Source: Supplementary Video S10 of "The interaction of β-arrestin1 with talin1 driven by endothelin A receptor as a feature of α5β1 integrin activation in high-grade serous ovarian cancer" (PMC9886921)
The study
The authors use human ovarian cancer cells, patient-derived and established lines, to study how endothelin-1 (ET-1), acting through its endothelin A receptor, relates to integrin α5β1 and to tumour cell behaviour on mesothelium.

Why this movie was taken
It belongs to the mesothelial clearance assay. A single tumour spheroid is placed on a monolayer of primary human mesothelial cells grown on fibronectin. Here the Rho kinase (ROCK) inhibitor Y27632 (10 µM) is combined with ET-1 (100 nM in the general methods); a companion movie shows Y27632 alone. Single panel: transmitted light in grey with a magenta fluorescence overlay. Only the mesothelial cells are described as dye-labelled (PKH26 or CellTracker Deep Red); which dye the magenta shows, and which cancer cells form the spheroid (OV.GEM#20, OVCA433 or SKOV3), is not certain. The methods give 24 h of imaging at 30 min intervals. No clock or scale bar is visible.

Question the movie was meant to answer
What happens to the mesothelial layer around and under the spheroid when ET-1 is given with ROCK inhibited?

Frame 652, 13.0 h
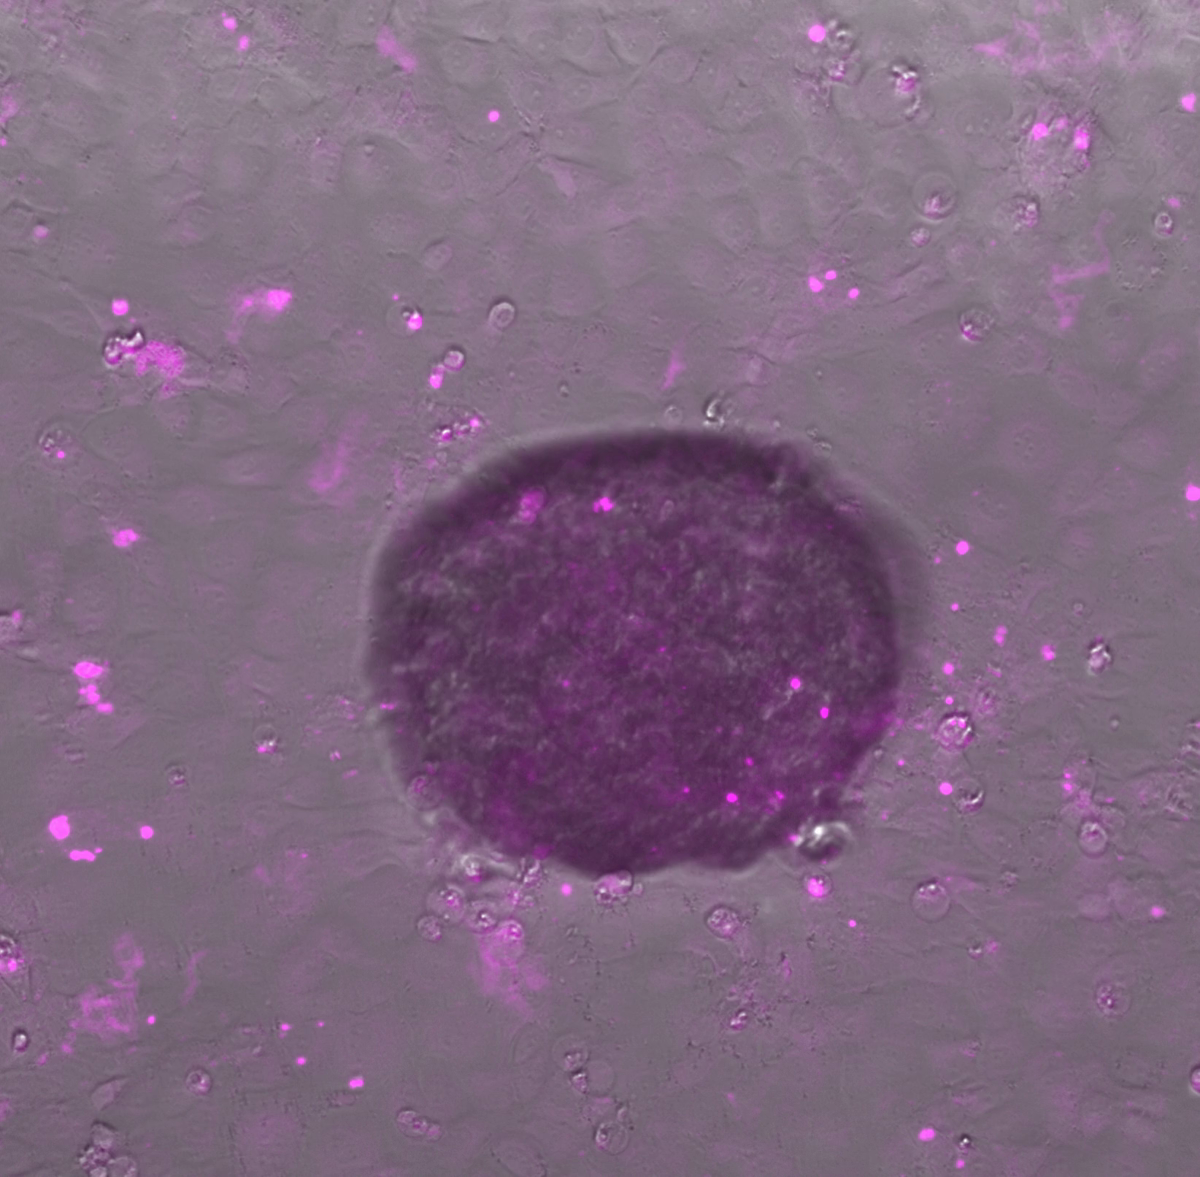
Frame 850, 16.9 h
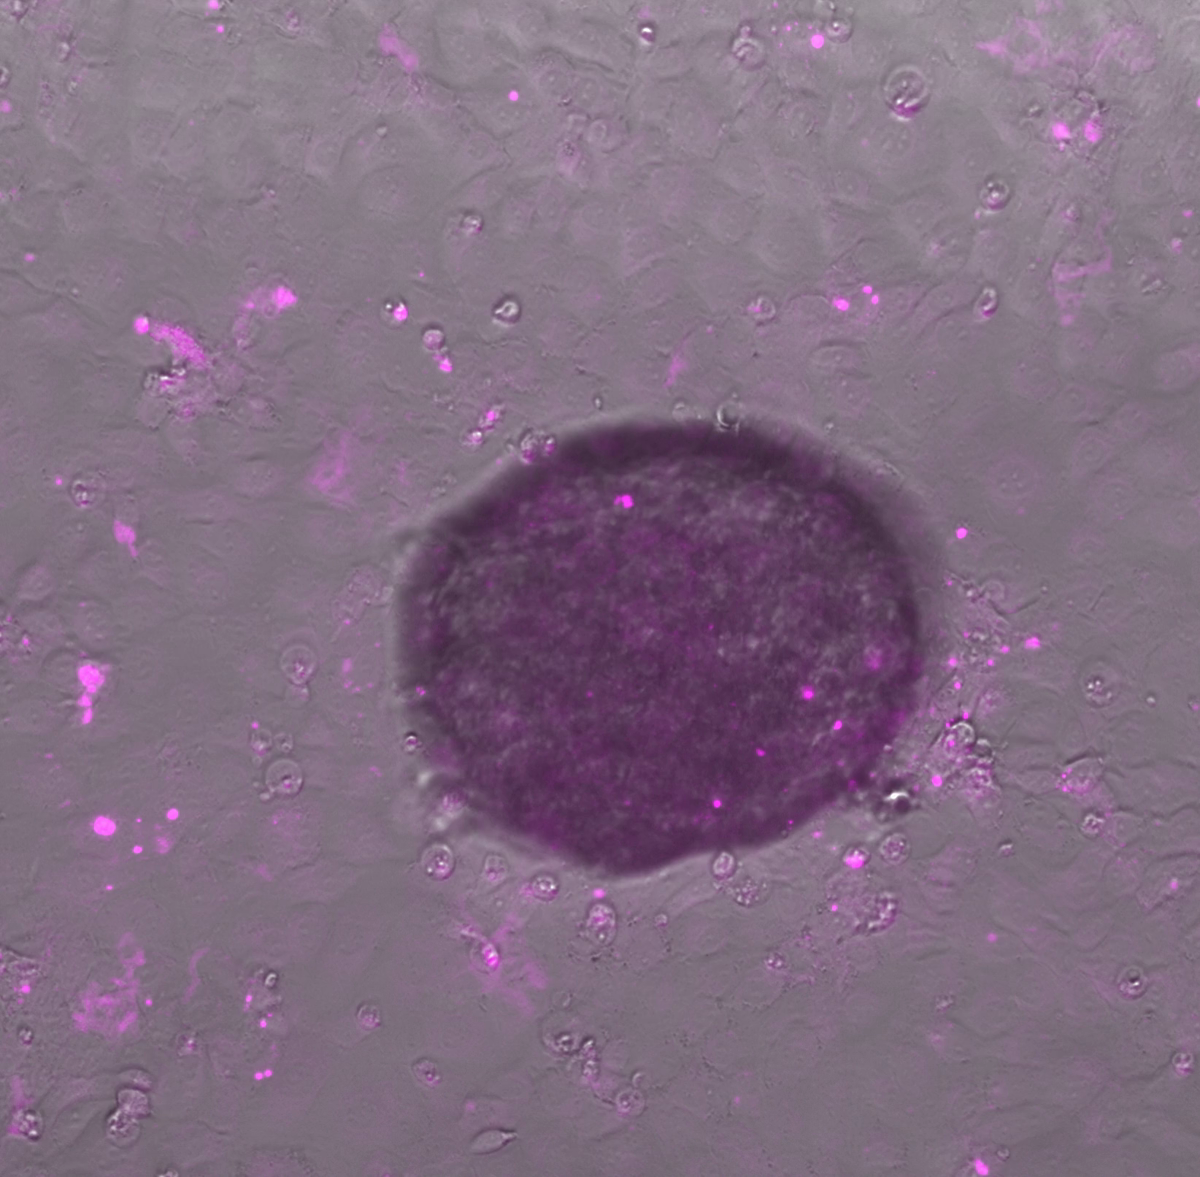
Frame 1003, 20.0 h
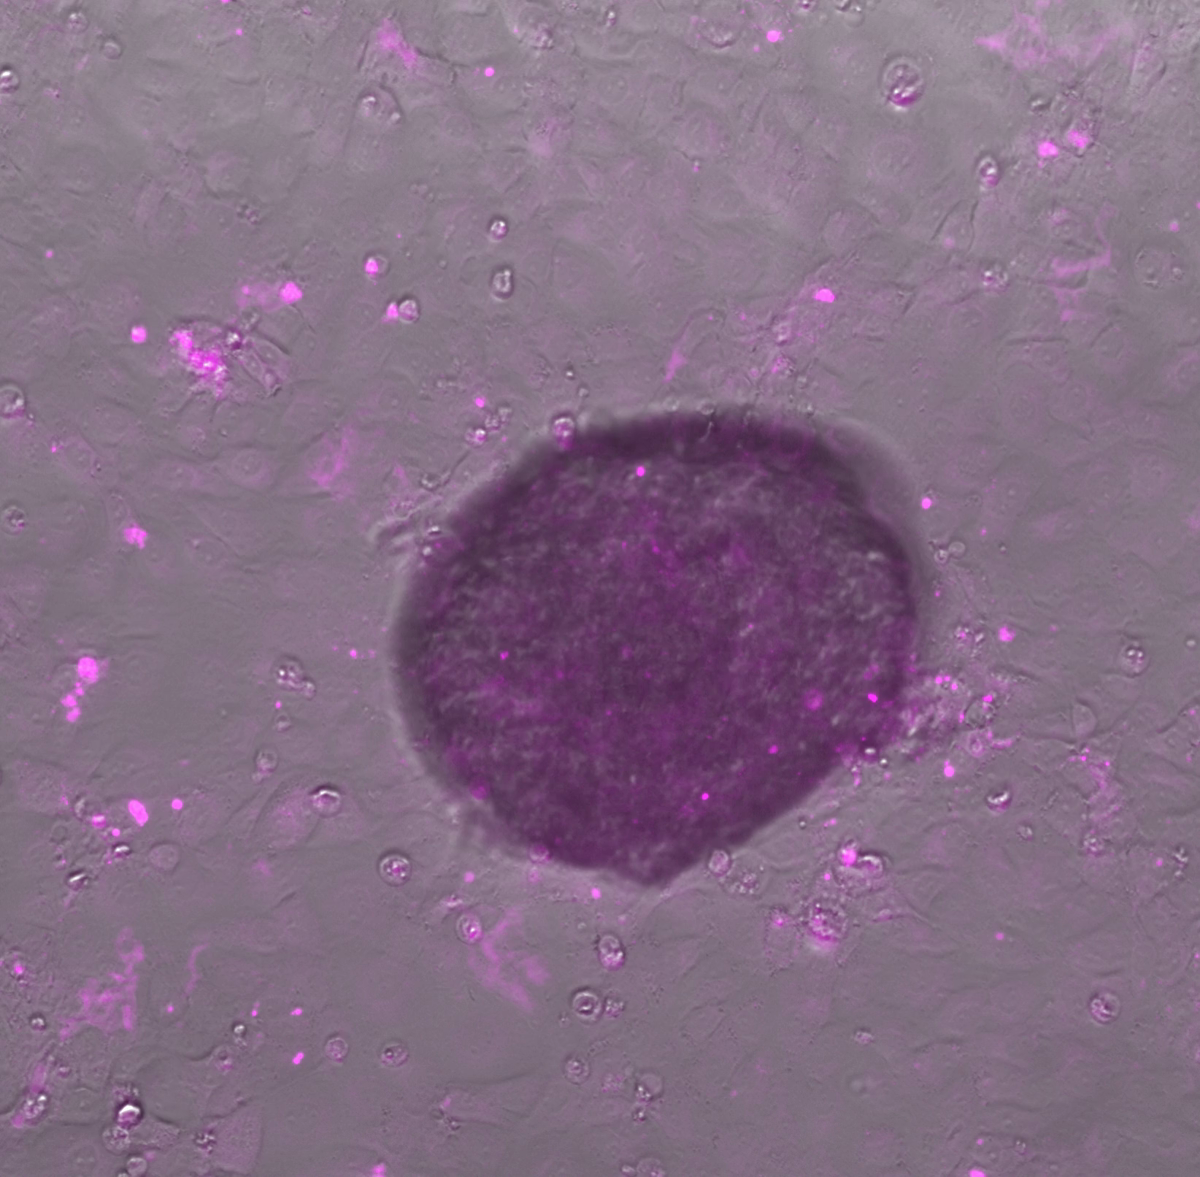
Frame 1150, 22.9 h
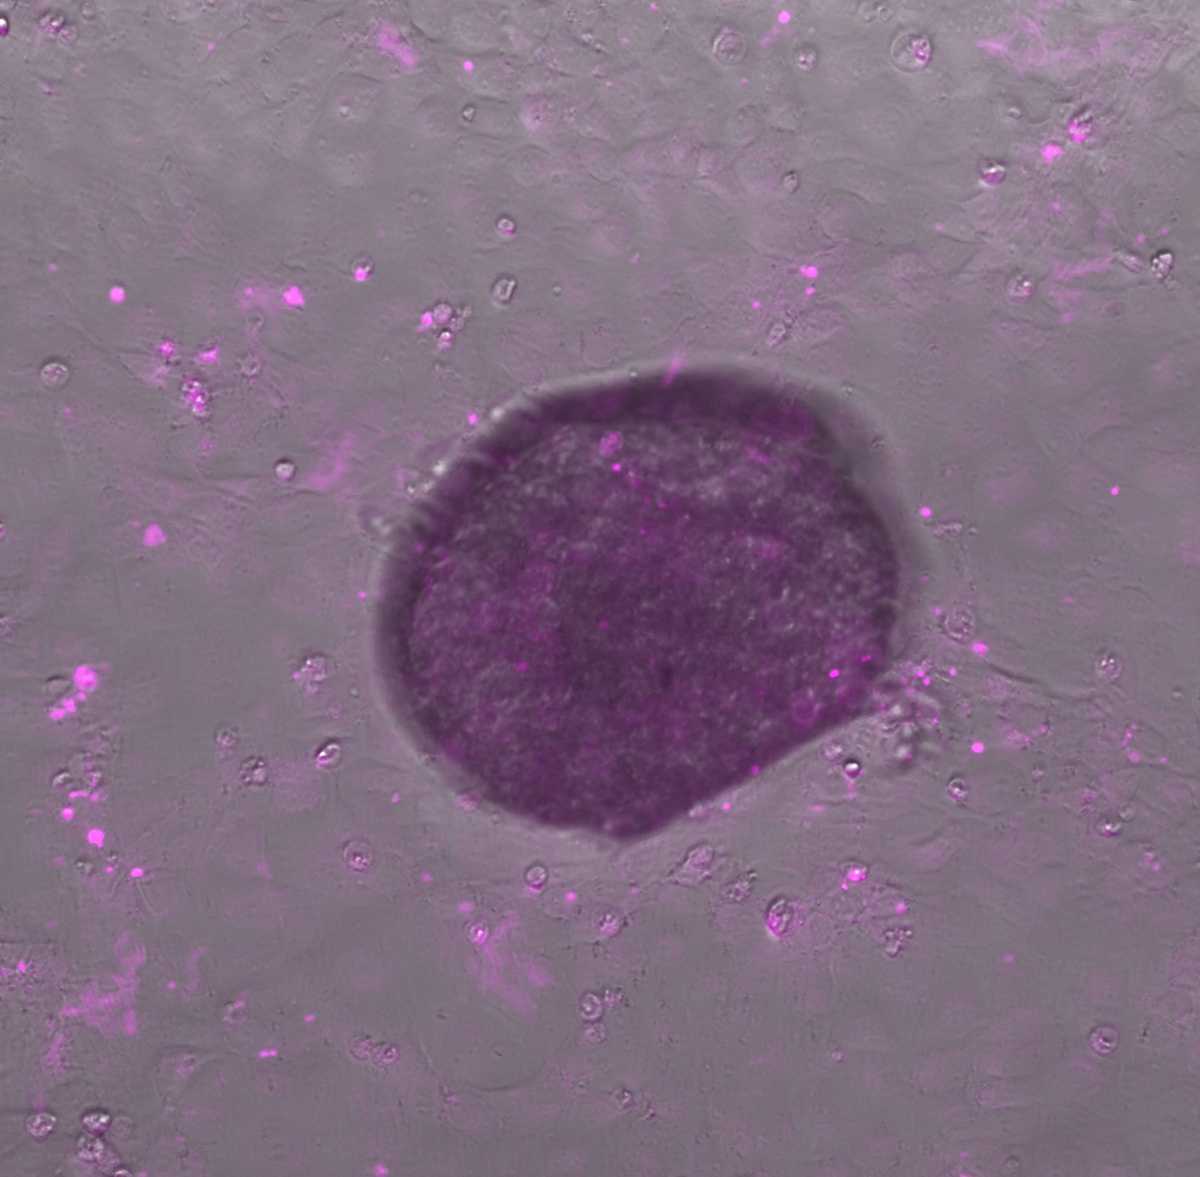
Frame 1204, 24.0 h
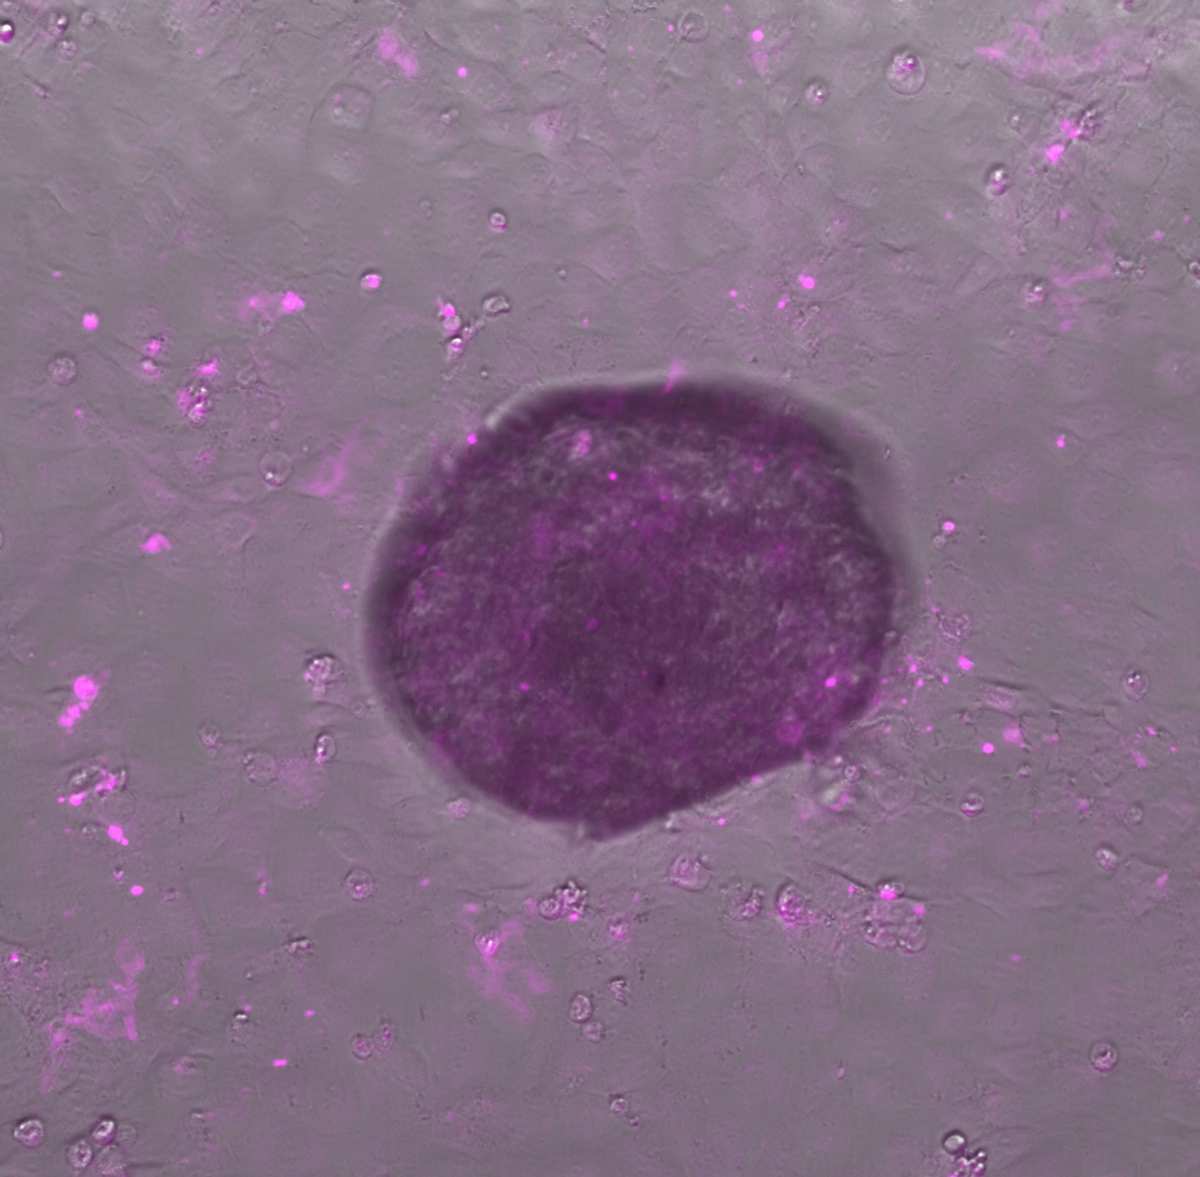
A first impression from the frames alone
Late opening starts under the spheroid's centre while the sheet at its margin stays closed. Frames: from 20.0 h a patch under the centre loses cell outlines and label. It grows in each later distinct image and stays enclosed by labelled material. The sheet outside shows no gap. Known: α5β1- and myosin-driven clearance is usually pictured as tumour cells pulling mesothelial cells outward. Inference: with ROCK inhibited and ET-1 present, an enclosed hole after a long delay could mean slow fatigue of mesothelial adhesion, ROCK-independent force (for example MLCK or MRCK), death of cells trapped under the aggregate, or fading drug activity. The delay and the central start are what deserve a second look.

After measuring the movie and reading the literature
Late hole beneath tumour is the assay's readout
With the ROCK inhibitor and endothelin-1, an enclosed hole becomes clear in the mesothelial layer under one tumour ball about 20 hours in, but enclosed holes are also seen under the ball in 4 of 5 other movies opened, and the authors outline and plot this result at 24 hours.

The tests that would settle cause are missing: this movie has no height sections, death marker or replicate spheroids. What follows is one spheroid over five images.

The hole is real. The file contains 25 distinct images, about hourly if the movie spans 24 h. In the separated fluorescence, a sharp-edged area without mesothelial outlines is seen near the spheroid centre from 20 h, beside in-focus labelled cells. After registration on the debris outside, label there equals its surround at 16-19 h and falls to 0.85-0.93 at 20-24 h; fine texture falls to 0.44-0.79. At the loosest threshold the area grows from about 5% to 11% of the footprint; stricter masks fragment, and earlier the detector also picks dim bands elsewhere. Transmitted light drops only about 1-5%, so a focus or opacity artefact is unlikely. The hole keeps at least 105 px from the spheroid edge.

The idea that an enclosed start is unusual does not hold. Enclosed holes under the footprint are seen in 4 of 5 other movies opened (S1, S2, S8, S9); S6 could not be read.

What differs is timing, 0 of those 4 starting late. S1, S2 and S9 show a gap in the first image. S8, like this movie, shows none under the centre at the start, yet opens by image 3 of 24. A missing starting gap therefore cannot be the whole explanation, while Y27632 alone (S9), with its early gap, gives no support for a ROCK-specific delay. The starting-gap comparison is by eye, because the automatic measure failed. "Late" also needs care: the site dimmed mildly and reversibly at 3-4 h, then label was raised at 5-8 and 12-13 h. Cells or debris may have gathered there first, but that is inference.

The source paper shows the result. Supplementary Fig. 7A outlines a hole under this spheroid at 24 h and plots about 0.17 of initial spheroid area, read by eye, above my 0.11; captions define clearance as the area of the "hole", and the text says Y27632 reduced the ET-1 effect. I found no onset time or growth curve there; the Original Data File holds blot labels. PMC12110144, opened in passages, reports clearance limited to beneath Ishikawa spheroids.

What remains new is one spheroid's delay, with its cause untested. Many spheroids, sorted by gaps at time zero, with a death reporter and Y27632 replenishment, would show whether it means anything.

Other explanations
1. Focus change, spheroid opacity or display artefact (about 5%): cell rings beside the patch stay sharp and the transmitted-light drop is only about 1-5%; the source figure outlines the hole in fluorescence. No z-stack is available for this movie.
2. Death or extrusion of trapped mesothelial cells (about 25% as a contributor): label is raised at the site at 5-8 and 12-13 h and bright specks remain in the hole. No death marker, so untested. PMC11907816 lists apoptosis among mechanisms that compromise the mesothelium.
3. ROCK-independent contractility (MLCK, MRCK) or Y27632 fading by 20 h (about 25% that one matters to the delay): untested here.
4. Dye dilution or bleaching (about 3%): overall dimming occurs, but does not predict a local, sharp-edged loss.
5. Widening of a small unseen gap: visible early gaps widen in S1 and S9. The reversible dim area at 3-4 h in S10 leaves this open.
These causes overlap and are not exclusive.

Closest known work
Nearest: PMC9886921 (opened), the source: a hole under this spheroid outlined and plotted at 24 h. What is left as new is only its time course in one spheroid.
PMC12110144 (opened in passages): clearance measured at 0 and 24 h as cells pushed away to create a space; Ishikawa spheroids cleared only the area beneath the spheroid. Same: clearance confined under the footprint. Differs: no ROCK inhibitor or ET-1 in the passages read.
PMC11907816 (opened in passages): clearance at spheroid attachment sites by mesothelial transition and migration; lists myosin force and apoptosis as mechanisms. Differs: BCAM, paracrine.
PMC8337086 (opened in passages): clearance depends on the state of the mesothelial sheet, and defects can form holes. Differs: no ROCK inhibition found.
PMC10804625 (not opened): talin-1/α5β1 and peritoneal clearance.
The 2011 myosin-force clearance paper (Iwanicki et al.) was searched for by title and not returned, so not tested.

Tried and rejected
A first relative-intensity segmentation picked dim rim regions rather than the hole. A texture/percentile detector and a seeded area measure find the hole from 20 h, but earlier they pick dim bands elsewhere, and they fragment at 24 h at two thresholds; a fixed ROI after substrate registration was used instead. The automatic area series rose in S9 to about frame 256, then fell as the threshold or window failed; it failed in S1, where the hole is obvious by eye. A later lowest-patch measure locked onto dark crop margins and did not find visible holes in S1, S8 or S10, so it is discarded and the starting-gap comparison is visual only. S6 colour decoding is blocky and unreadable under the spheroid. A guessed PMC id was an unrelated paper.

